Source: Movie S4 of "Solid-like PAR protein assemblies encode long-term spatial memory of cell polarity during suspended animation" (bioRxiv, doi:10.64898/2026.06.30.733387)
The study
The authors mount one-cell C. elegans embryos in an oxygen-scavenging buffer, which reversibly arrests development (suspended animation), and follow the proteins that mark the anterior-posterior axis during arrest and after oxygen returns.

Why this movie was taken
It is part of testing whether other anterior polarity proteins affect PAR-3 as embryos enter anoxia. Both embryos express PAR-3::GFP (greyscale; brighter means more PAR-3 at or near the cell surface), a membrane-associated protein that forms clusters. Left panel: control RNAi, labelled Wild-type. Right panel: cdc-42(RNAi), depleted of the GTPase CDC-42. Imaging is TIRF at the cortical plane, so only the surface nearest the coverslip is seen. Time is printed in minutes from anoxia entry, 0 to 59 min; the methods give 1 min between frames for anoxia entry. There is no scale bar. Anterior is probably left, but this is not labelled. The exact cell-cycle stage at arrest is not given for these embryos.

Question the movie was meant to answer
How do the number, brightness and position of PAR-3 clusters behave during entry into anoxia, and does this differ when CDC-42 is depleted?

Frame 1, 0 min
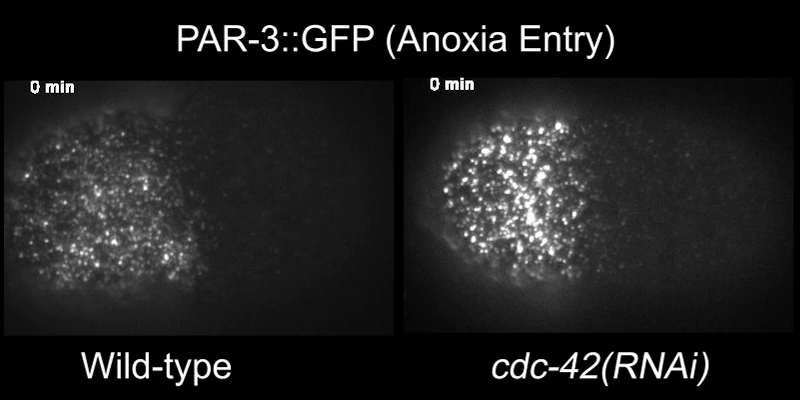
Each panel shows the cortex of a one-cell *C. elegans* embryo that has already polarised. PAR-3 fills roughly one half, presumably the anterior, and thins out abruptly near mid-embryo, leaving only sparse, faint puncta beyond.

From other work, PAR-3 oligomerises into membrane-bound clusters, which actomyosin flows can carry anteriorly. The posterior kinase PAR-1 phosphorylates PAR-3 and opposes its accumulation there. PAR-3 clusters also recruit PAR-6 and the kinase PKC-3, which exchange with a more diffusive, active pool bound to CDC-42; PKC-3 in turn drives posterior PARs off the anterior membrane. Cluster assembly, turnover and this mutual antagonism depend on phosphorylation and cortical dynamics, so falling oxygen, which should lower ATP, tests what holds the pattern together. Depleting CDC-42 asks whether PAR-3 needs its partner pathway to respond.

At time zero, control PAR-3 forms many small, mostly dim clusters with a few brighter ones. The CDC-42-depleted embryo carries larger, much brighter clusters, some nearly merging, over a somewhat shorter domain. Losing CDC-42 probably shifts the balance toward PAR-3 assemblies, although cell-cycle stage, expression level or coverslip contact could contribute. CDC-42 depletion therefore has not prevented PAR-3 asymmetry here, and the two embryos enter anoxia from different baselines.

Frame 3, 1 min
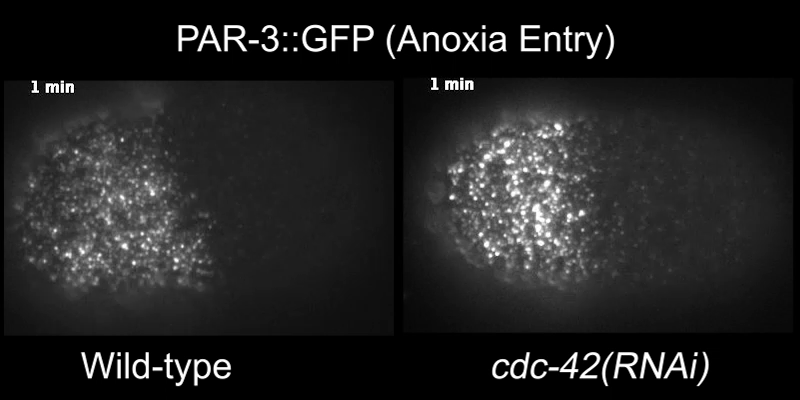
The cortex is carrying PAR-3 toward the posterior in both embryos, opposite to the anterior-directed flow that polarises the zygote. Control clusters shift together as a sheet by about 2.5% of embryo length in this first minute, with a smaller sideways component. Their domain therefore reaches further posteriorly along one flank and its edge starts to tilt. The faint outline of the posterior pole stays put, so drift of the whole embryo is unlikely. Cortical tension may be relaxing as oxygen falls, although rolling inside the eggshell could add the sideways part.

In the CDC-42-depleted embryo, clusters along one flank move posteriorly by a similar amount, while those on the other flank, including a very bright one, hardly move. Matching is weaker there because the pattern is also being remodelled: the very largest, nearly merged patches are fewer and many dimmer clusters fill the gaps. PAR-3 is probably still exchanging between clusters, membrane and cytoplasm; a slight change in contact with the coverslip could also reveal more dim clusters. One minute is too short to assign any of this firmly to oxygen loss.

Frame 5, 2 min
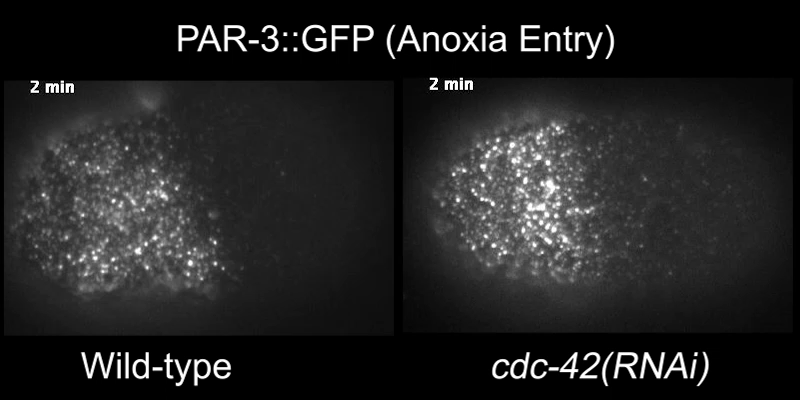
The control cortex moves PAR-3 posteriorly even faster in this second minute. Its clusters again shift as one sheet, by about 3.5% of embryo length, and the domain's edge advances mainly along one flank, so the boundary becomes more oblique. For an embryo about 50 µm long this is roughly 1.7 µm/min, slower than and opposite to the 6-10 µm/min flows of normal polarity establishment (PMC5563072). Recoil of a cortex that had been contracting anteriorly would explain it. Anterior clusters keep their spacing well enough to be matched, so they are carried, not newly assembled, at the advancing edge.

Without CDC-42, the flank that moved before shifts again by about 2%, while the other side stays nearly still. The brightest clusters lie close to the posterior edge of the domain, some in short rows, one of which points into the posterior half. Toward the anterior tip many clusters look smaller or dimmer than a minute ago, so PAR-3 is probably leaving some of them. Slightly more faint puncta appear in the posterior half, too few to show that PAR-3 is spreading. Polarity holds in both embryos, with no arrest yet.

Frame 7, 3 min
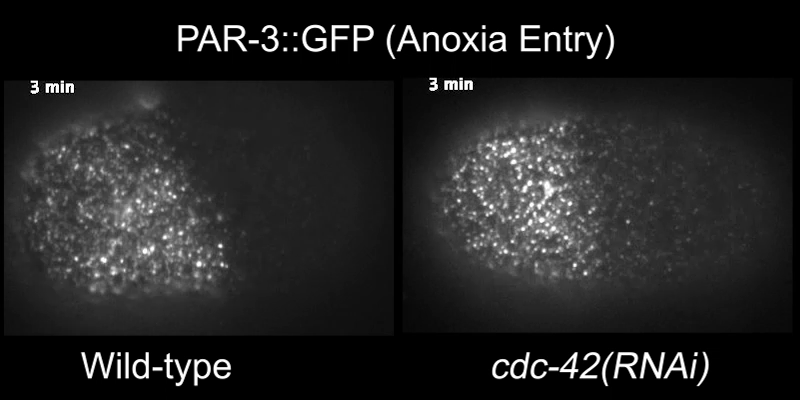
The control cortex is still carrying PAR-3 posteriorly as a sheet, but more slowly than in the previous minute. Many bright clusters, especially near the posterior edge, can be matched to their earlier positions, and most moved by about 2% of the embryo's length with their spacing kept. These clusters persist while their support moves, consistent with known linkage of PAR-3 to cortical actomyosin. In another control embryo of this study, the pseudocleavage furrow present at anoxia entry also relaxes within minutes, so a loss of cortical tension is a plausible cause here. The edge advances with its clusters, so this is not evidence of PAR-3 assembling in new territory.

Without CDC-42, the anterior sheet has now almost stopped. The short row pointing posteriorly has dispersed, so it was transient, though a bright group persists just anterior to the boundary. More faint puncta dot the posterior half, nearly to the pole. PAR-3 may be loading weakly there, or more membrane may lie close to the coverslip. Both embryos remain polarised.

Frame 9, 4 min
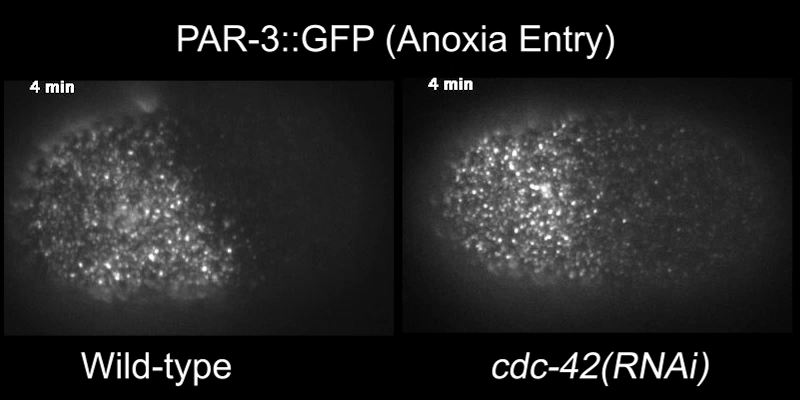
The control cortex keeps carrying PAR-3 clusters as a sheet, still slowing. Nearly all the brightest ones can be matched to the last frame, and most moved posteriorly and to one side by about 2% of embryo length, including the close pair near the domain's middle and the large ones near its edge. A rounded body at the embryo margin, probably a polar body, hardly moved, which makes whole-embryo drift less likely than cortical movement. Rolling within the eggshell could still explain the sideways part. The bright clusters survive, but nearest the anterior tip clusters have been dimming since the start while the signal between them has not fallen. PAR-3 is probably passing from clusters into a more diffuse membrane pool there; membrane lifting at the tip could contribute.

Without CDC-42, the sheet stays almost in place and several bright clusters persist near the boundary. Faint puncta are again more numerous in the posterior half, continuing the trend since 2 min, while the control posterior stays nearly bare. Weaker exclusion of PAR-3 there is plausible, perhaps because PAR-1 activity or anterior-directed flow is falling, but closer membrane contact with the coverslip remains possible.

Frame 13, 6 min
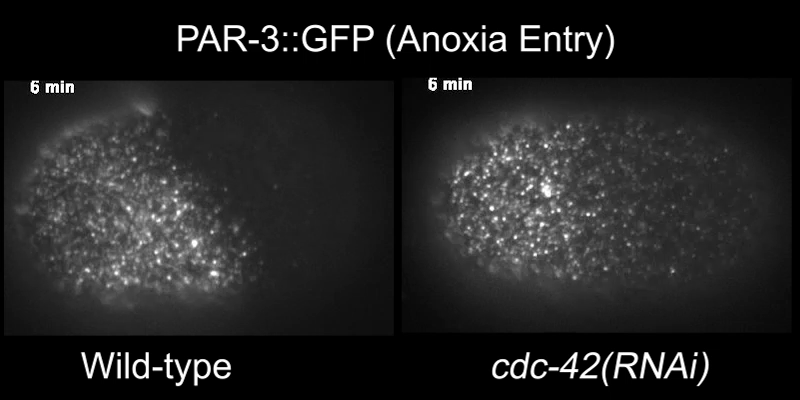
PAR-3 polarity is weakening in the CDC-42-depleted embryo, while the control keeps a sharp domain on a cortex that is still moving. Without CDC-42, posterior puncta have gone from a faint haze to discrete clusters reaching almost to the pole, a few now as bright as moderate anterior ones. The bright group near the boundary has stayed in place, drawing from an elongated cluster into a more compact one, so wholesale posterior movement of the sheet cannot explain them. Their growing brightness against a still-dark background favours local assembly or growth of PAR-3 clusters, perhaps because PAR-1 or PKC-3 activity is falling, though closer membrane contact may contribute. Anteriorly, bright clusters look sparser, so some PAR-3 may be redistributing.

In the control, the domain's posterior tip advances again by a few percent of embryo length, with large clusters still near its edge and the probable polar body nearly still. The posterior remains almost bare, so this still looks like cortical movement rather than lost exclusion.

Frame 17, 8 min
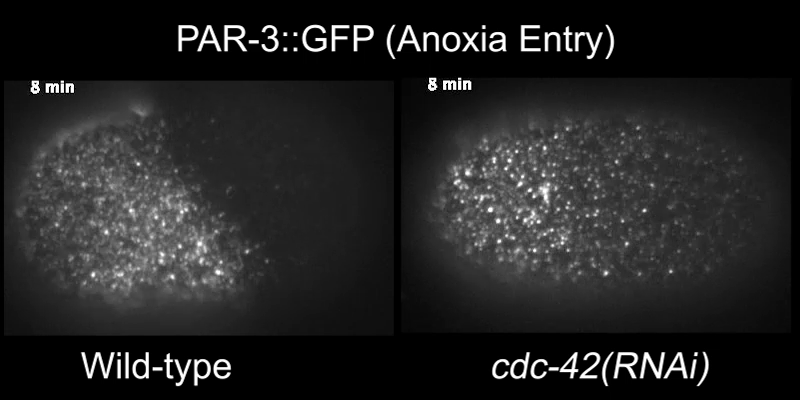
In the CDC-42-depleted embryo, the PAR-3 pattern is shifting from one anterior domain toward clusters across most of the cortex, still densest anteriorly. Posterior clusters have become brighter and more discrete, blurring the boundary. Several bright anterior clusters can be followed throughout the interval with almost no displacement, so transport of the anterior sheet is unlikely to supply the posterior ones. PAR-3 is more likely assembling there from membrane or cytoplasmic pools, perhaps as exclusion by PAR-1 weakens. Anteriorly, the overall signal keeps falling and bright clusters now stand more clearly apart; small clusters may be merging or giving up PAR-3 to larger ones, though sharper membrane contact could contribute. The bright group near the old boundary has loosened into an elongated set of spots, so its earlier compaction was transient.

Control PAR-3 remains a densely packed domain, but it is losing its brightest clusters: there are now about 40% fewer than at 2 min, while the diffuse signal around them has risen. PAR-3 is therefore probably leaving clusters for the surrounding membrane, as in another control embryo of this study. The domain's edge creeps only slightly posteriorly, with a few faint puncta just beyond it. Exclusion is largely intact.

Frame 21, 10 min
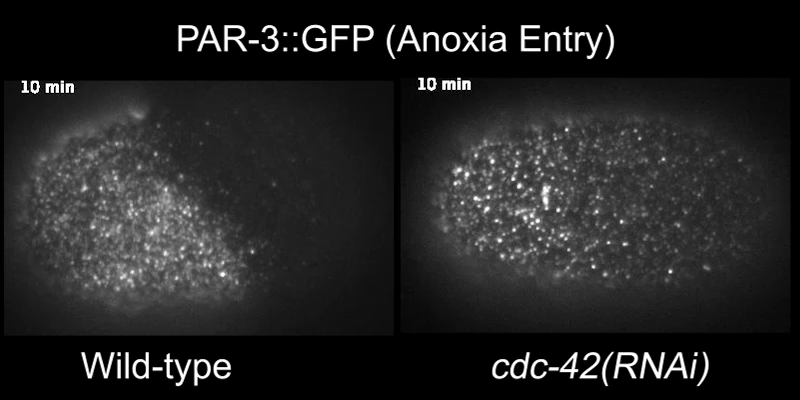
The cortex is settling in both embryos, so PAR-3 clusters now change mostly in place. In the CDC-42-depleted embryo, the trio at the anterior tip, the elongated group near the old boundary and bright clusters along the flank can all be followed for two minutes with little displacement. Around them, crowded patches resolve into discrete, rounder spots separated by darker membrane. PAR-3 may be moving from small clusters into larger ones, or neighbours may be joining, but sharper membrane contact could contribute. The posterior is still gaining PAR-3: the signal in its clusters rises by about 40% in these two minutes and more of them stand out near the pole, though the anterior remains favoured.

In the control, bright clusters at the domain's posterior tip stay almost fixed, suggesting that the earlier sheet movement is fading, perhaps as falling ATP limits actomyosin. Its clusters look finer and more separate than at 8 min, and a few more faint puncta dot the posterior half. This is at most a hint of loosening exclusion, and the main boundary holds.

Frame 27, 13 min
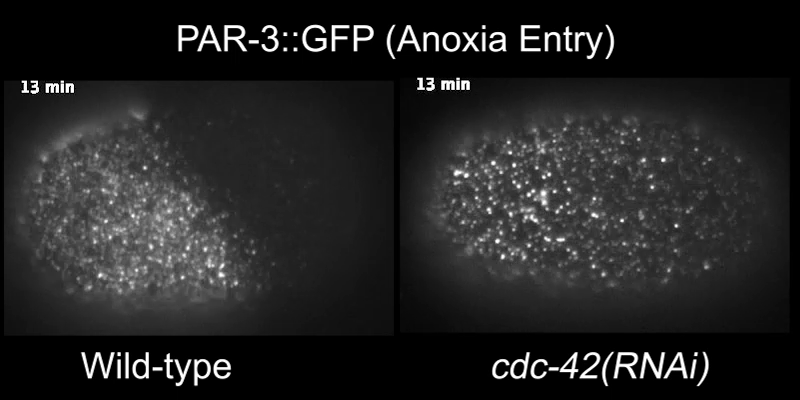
PAR-3 in the CDC-42-depleted embryo keeps coarsening on a nearly stationary cortex, now in both halves. The anterior-tip trio and many bright flank clusters stay in place, while the fine spots between them thin out and leave darker gaps, most visibly around mid-embryo. PAR-3 is probably leaving small clusters for larger ones or for the cytoplasm, though weaker membrane contact could hide dim spots. Posterior clusters brighten clearly over these three minutes, while the average signal there barely changes, so PAR-3 is concentrating into them more than it is spreading further. Large clusters are not simply growing: the elongated group near the old boundary resolves into two main spots by 12 min, then looks smaller and dimmer at 13 min. Local rearrangement also continues, as a thin row of small clusters on one flank is lost within the first minute and a short, bright paired cluster later appears nearby.

Control PAR-3 keeps its oblique boundary, with bright clusters persisting near its posterior tip. Posterior puncta remain sparse and, if anything, fainter, weakening the earlier hint of loosening exclusion.

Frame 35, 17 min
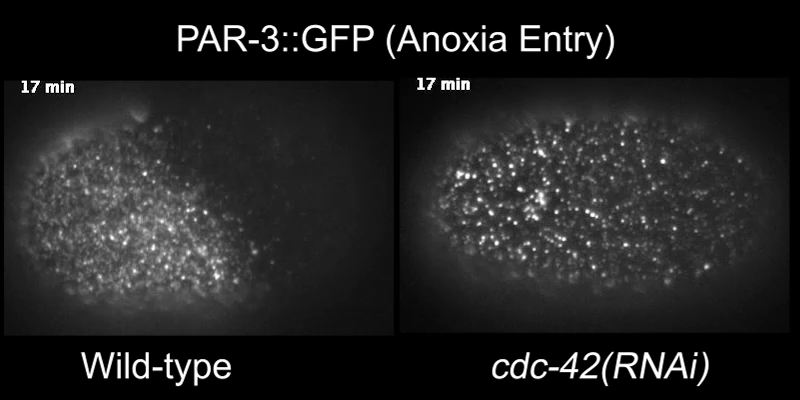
PAR-3 clusters in the CDC-42-depleted embryo now mostly hold their positions while local groups keep exchanging material, so the cortex has nearly stopped but PAR-3 has not. The anterior-tip group and an irregular bright patch about one third of the way along the embryo persist for the full four minutes. Nearby, a compact cluster brightens toward one flank and a mid-embryo pair becomes a row of three spots. The short paired cluster on the other flank breaks into smaller spots, and a thin row that appears farther posteriorly at 14-15 min shrinks to about one spot. Coarsening is therefore neither uniform nor one-way; PAR-3 is probably still joining and leaving clusters, with residual cortical tension perhaps aligning them. Posterior clusters keep brightening, including near the pole, while anterior clusters become fewer.

Control PAR-3 keeps its oblique boundary and almost bare posterior. Its clusters are finer and hazier than in the other embryo and change more from minute to minute, so they are less settled. Their brightness varies slightly and is lowest at about 16 min, with no lasting loss. Bright clusters persist near the posterior edge.

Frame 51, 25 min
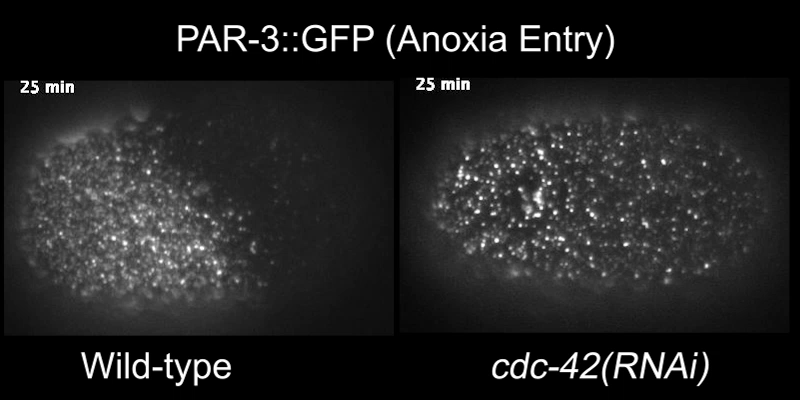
PAR-3 in the control is now gathering into separate clusters on a nearly fixed cortex. A bright cluster beside the oblique boundary keeps its place for all eight minutes, while the hazy signal around it gradually becomes finer, distinct spots, including toward the anterior. The signal held in clusters rises by about 15% and bright clusters become more numerous, while the average signal across the domain does not rise. PAR-3 is therefore probably moving from diffuse membrane pools into clusters, although better membrane contact could sharpen some. This reverses the loss of bright clusters seen in the first minutes. A few faint posterior puncta are visible, yet exclusion holds.

Without CDC-42, most clusters also stay put and still reach nearly to the posterior pole, where they brighten only slowly. The irregular patch one third of the way along gathers into a brighter, partly joined mass beside a darker gap, suggesting local merging or capture of PAR-3. The anterior-tip group meanwhile rearranges into more separate spots with little net loss, and the mid-embryo row shortens, so PAR-3 still redistributes locally despite little cortical movement.

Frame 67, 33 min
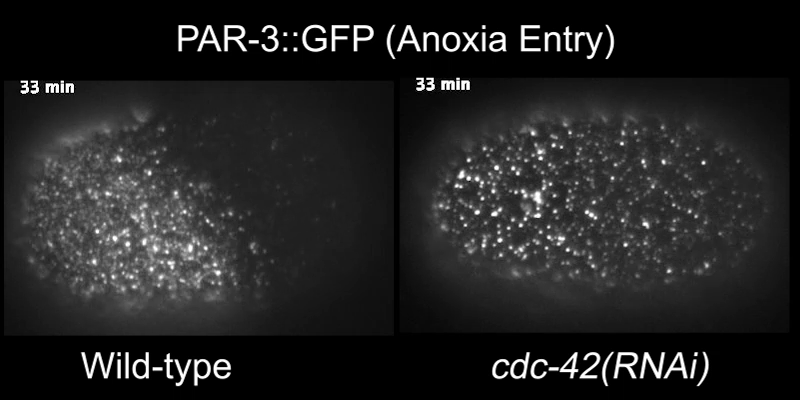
PAR-3 is now coarsening in the control as well, on a cortex that has almost stopped. A pair of bright clusters mid-domain and a single one near the oblique boundary keep their positions for all eight minutes, while the haze between clusters breaks into distinct spots and darker gaps. Growth is selective: a cluster toward the flank brightens in place, one of two neighbours near the boundary comes to outshine the other, and another brightens and then fades. PAR-3 is probably passing from diffuse or small pools into favoured clusters, though focus could sharpen some. The posterior stays nearly empty, so coarsening here has not required loss of exclusion.

Without CDC-42, clusters remain spread nearly to the posterior pole, with no further advance. The joined mass contracts into a brighter spot with a dimmer remnant, consistent with local merging or partial loss. The anterior-tip group draws back into a brighter patch, so local gathering of PAR-3 continues there too.

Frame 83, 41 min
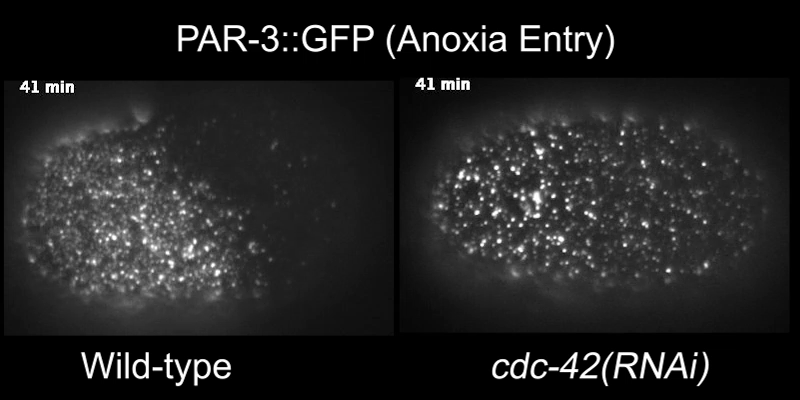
PAR-3 clusters in both embryos have settled into a nearly fixed arrangement, so the fastest remodelling now seems to be over. In the control, the mid-domain pair, two bright clusters toward the flank and many near the oblique boundary hold their places for all eight minutes. Change is local: one bright cluster near the boundary becomes elongated, apparently with a close neighbour, while the haze around many clusters varies back and forth, probably through focus or membrane contact. Beyond the boundary a few isolated puncta are slowly brightening in place, but they stay dim and too few to fill the near-empty posterior.

Without CDC-42, the anterior-tip group and the patch one third of the way along also persist. The patch remains a bright, elongated mass with a dimmer side, so the contraction noted at 33 min did not continue into one compact spot. Low ATP has probably stilled actomyosin and slowed PAR-3 exchange, but stable positions alone cannot show that exchange has stopped. Neither embryo's broad distribution changes.

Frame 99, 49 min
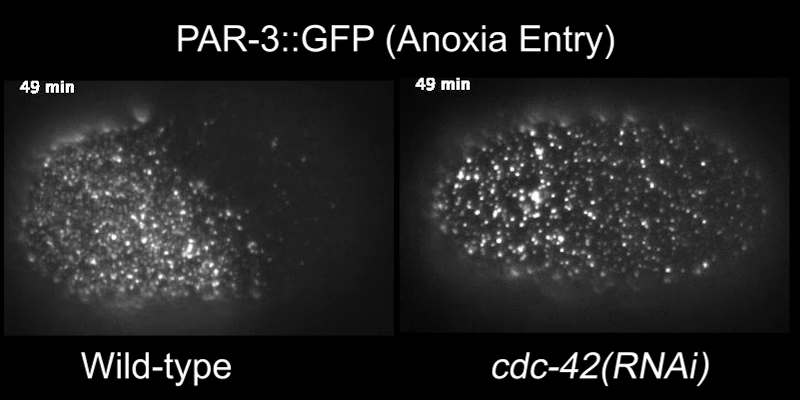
PAR-3 stays in a nearly fixed arrangement in both embryos, with only slow, local remodelling left. In the control, the mid-domain pair and most bright clusters near the oblique boundary keep their places for all eight minutes. The elongated cluster near the boundary persists and becomes a more continuous short bar, so close neighbours may be joining without wider cortical movement. Of the two bright clusters toward the flank, one stays bright while the other fades in place, suggesting that clusters can still lose PAR-3, though local focus could contribute. The posterior remains almost bare.

Without CDC-42, the anterior-tip group holds, and the patch one third of the way along draws into a more compact bright core with smaller neighbours. Clusters still reach nearly to the posterior pole without further gain. The broad PAR-3 difference that arose early is therefore maintained through prolonged anoxia, probably because little ATP remains for cortical flow or phosphorylation to rearrange it; this movie does not measure either.

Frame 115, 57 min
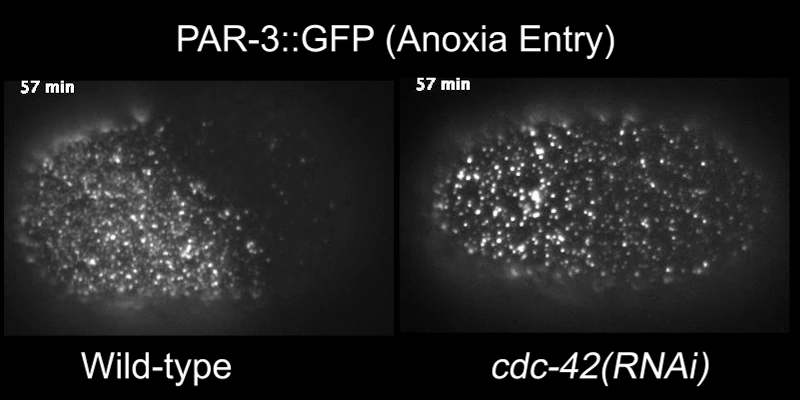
PAR-3 is now close to static in both embryos, with almost no movement of the cortex and no further change in where clusters lie. In the control, the mid-domain pair, the short bar near the oblique boundary and the small group at the boundary's edge all keep their places for eight minutes. The signal held in clusters and their sharpness stay level over this interval, so coarsening there has reached a plateau. Single clusters still brighten or dim slightly. The posterior still holds only a few faint puncta.

Without CDC-42, the anterior-tip group and the compact patch one third of the way along persist, and clusters still reach almost to the posterior pole. Nearly an hour into anoxia, each embryo therefore retains its own pattern. Cluster maintenance probably needs little ongoing ATP use or active cortical flow, although slow exchange within stable clusters would be invisible here.

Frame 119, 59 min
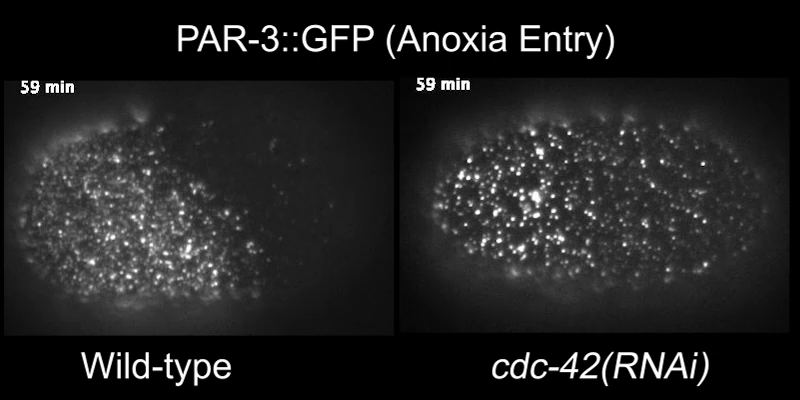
PAR-3 stays locked in place in both embryos over these last two minutes. In the control, the mid-domain pair, the short bar near the oblique boundary and the group at its edge all hold position, while only the finest spots between them flicker. Without CDC-42, the anterior-tip group, the compact patch and the scattered posterior clusters also persist. Cortical flow has effectively stopped, probably because ATP is low, yet PAR-3 remains clustered on the membrane.

Over the hour, the control kept its domain, first lost some of its brightest clusters and then slowly gathered PAR-3 into more distinct ones. The CDC-42-depleted embryo began with larger clusters, which also dimmed before coarsening again, and it gained posterior clusters over about the first twenty minutes. Normal CDC-42 levels are therefore not needed for PAR-3 to cluster or persist in anoxia, but CDC-42 may help restrict PAR-3 to the anterior as oxygen falls. With one embryo each and different starting states, this remains tentative, and the movie does not show whether the pattern recovers when oxygen returns.

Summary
PAR-3 assembles into membrane clusters. From other work, cortical flow, oligomerisation and posterior exclusion by PAR-1 place them anteriorly. Both embryos start with anterior PAR-3 (0 min), but CDC-42 depletion begins with larger, brighter clusters. In the control, clusters shift posteriorly as a sheet from 0 to about 6 min, fastest in the first two minutes, making the boundary oblique. The cortex settles by about 10 min and the posterior stays nearly empty. Bright control clusters decline between about 2 and 8 min, stay low until about 16 min, then grow and separate until about 40-45 min. Without CDC-42, the sheet moves less and stops by about 3 min. Initial clusters become smaller and dimmer by 4 min, while new puncta appear posteriorly, approach the pole by 8-10 min and brighten until about 20 min. Since anterior clusters hardly move then, these probably assemble locally. PAR-3 then coarsens into fewer, well-separated bright clusters, mostly by 33 min. From about 40 min both patterns are nearly fixed, probably because low ATP limits actomyosin and PAR-3 exchange; neither was measured.

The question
The movie answers partly. Position differs most clearly: control PAR-3 remains anterior through 59 min, whereas without CDC-42 clusters occupy nearly the whole cortex by about 10 min, though still favouring the anterior. Brightness follows the same course in both, a loss of bright clusters and then regrowth, but regrowth starts earlier (about 10 min against about 17) and is coarser without CDC-42, where the pattern also stops reshuffling sooner. Number changes with it: anterior clusters fall by roughly a fifth from 8 min to the plateau without CDC-42 while its posterior ones multiply; in the control, bright clusters roughly double between 10 and 49 min. CDC-42 is not strictly needed for clustering, but probably helps confine PAR-3. One embryo each, different starting states, unknown cell-cycle stage and no normoxic CDC-42-depleted embryo leave anoxia's contribution unproven.

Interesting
1. PAR-3 coarsens on a nearly still cortex. Large clusters may capture PAR-3 from smaller ones through the membrane or cytoplasm, without flow-driven collisions. I am confident about coarsening, as average signal stays level or falls while cluster signal rises, and unsure of the mechanism. Single-cluster tracking and FRAP in anoxia would separate exchange, merging and loss.

2. Clusters dim before they coarsen, with or without CDC-42. Another control embryo of this study (Movie S2) shows an even stronger dip, lowest near 6 min, so the dip is not specific to CDC-42 loss. It may be a response to falling ATP, or the cell cycle advancing before arrest: elsewhere, PAR-3 oligomers shrink to about half their maximum size during polarity maintenance (PMC11383301). Posterior spread without CDC-42 might then partly be ordinary maintenance failure. I have moderate confidence in the dip and low confidence in its cause. Staging with a histone marker and filming in normal oxygen would test it.

3. The control cortex runs backwards on anoxia entry, and the oblique boundary it leaves persists for almost an hour. Relaxing contractility is the likely cause, since furrows in other control embryos of this study (Movies S1 and S5) also relax within minutes; arrest may then preserve the last geometry. I am confident of the movement and persistence, less so of the cause, since rolling could tilt the boundary. Imaging myosin and an eggshell marker, then restoring oxygen, would show whether it realigns.

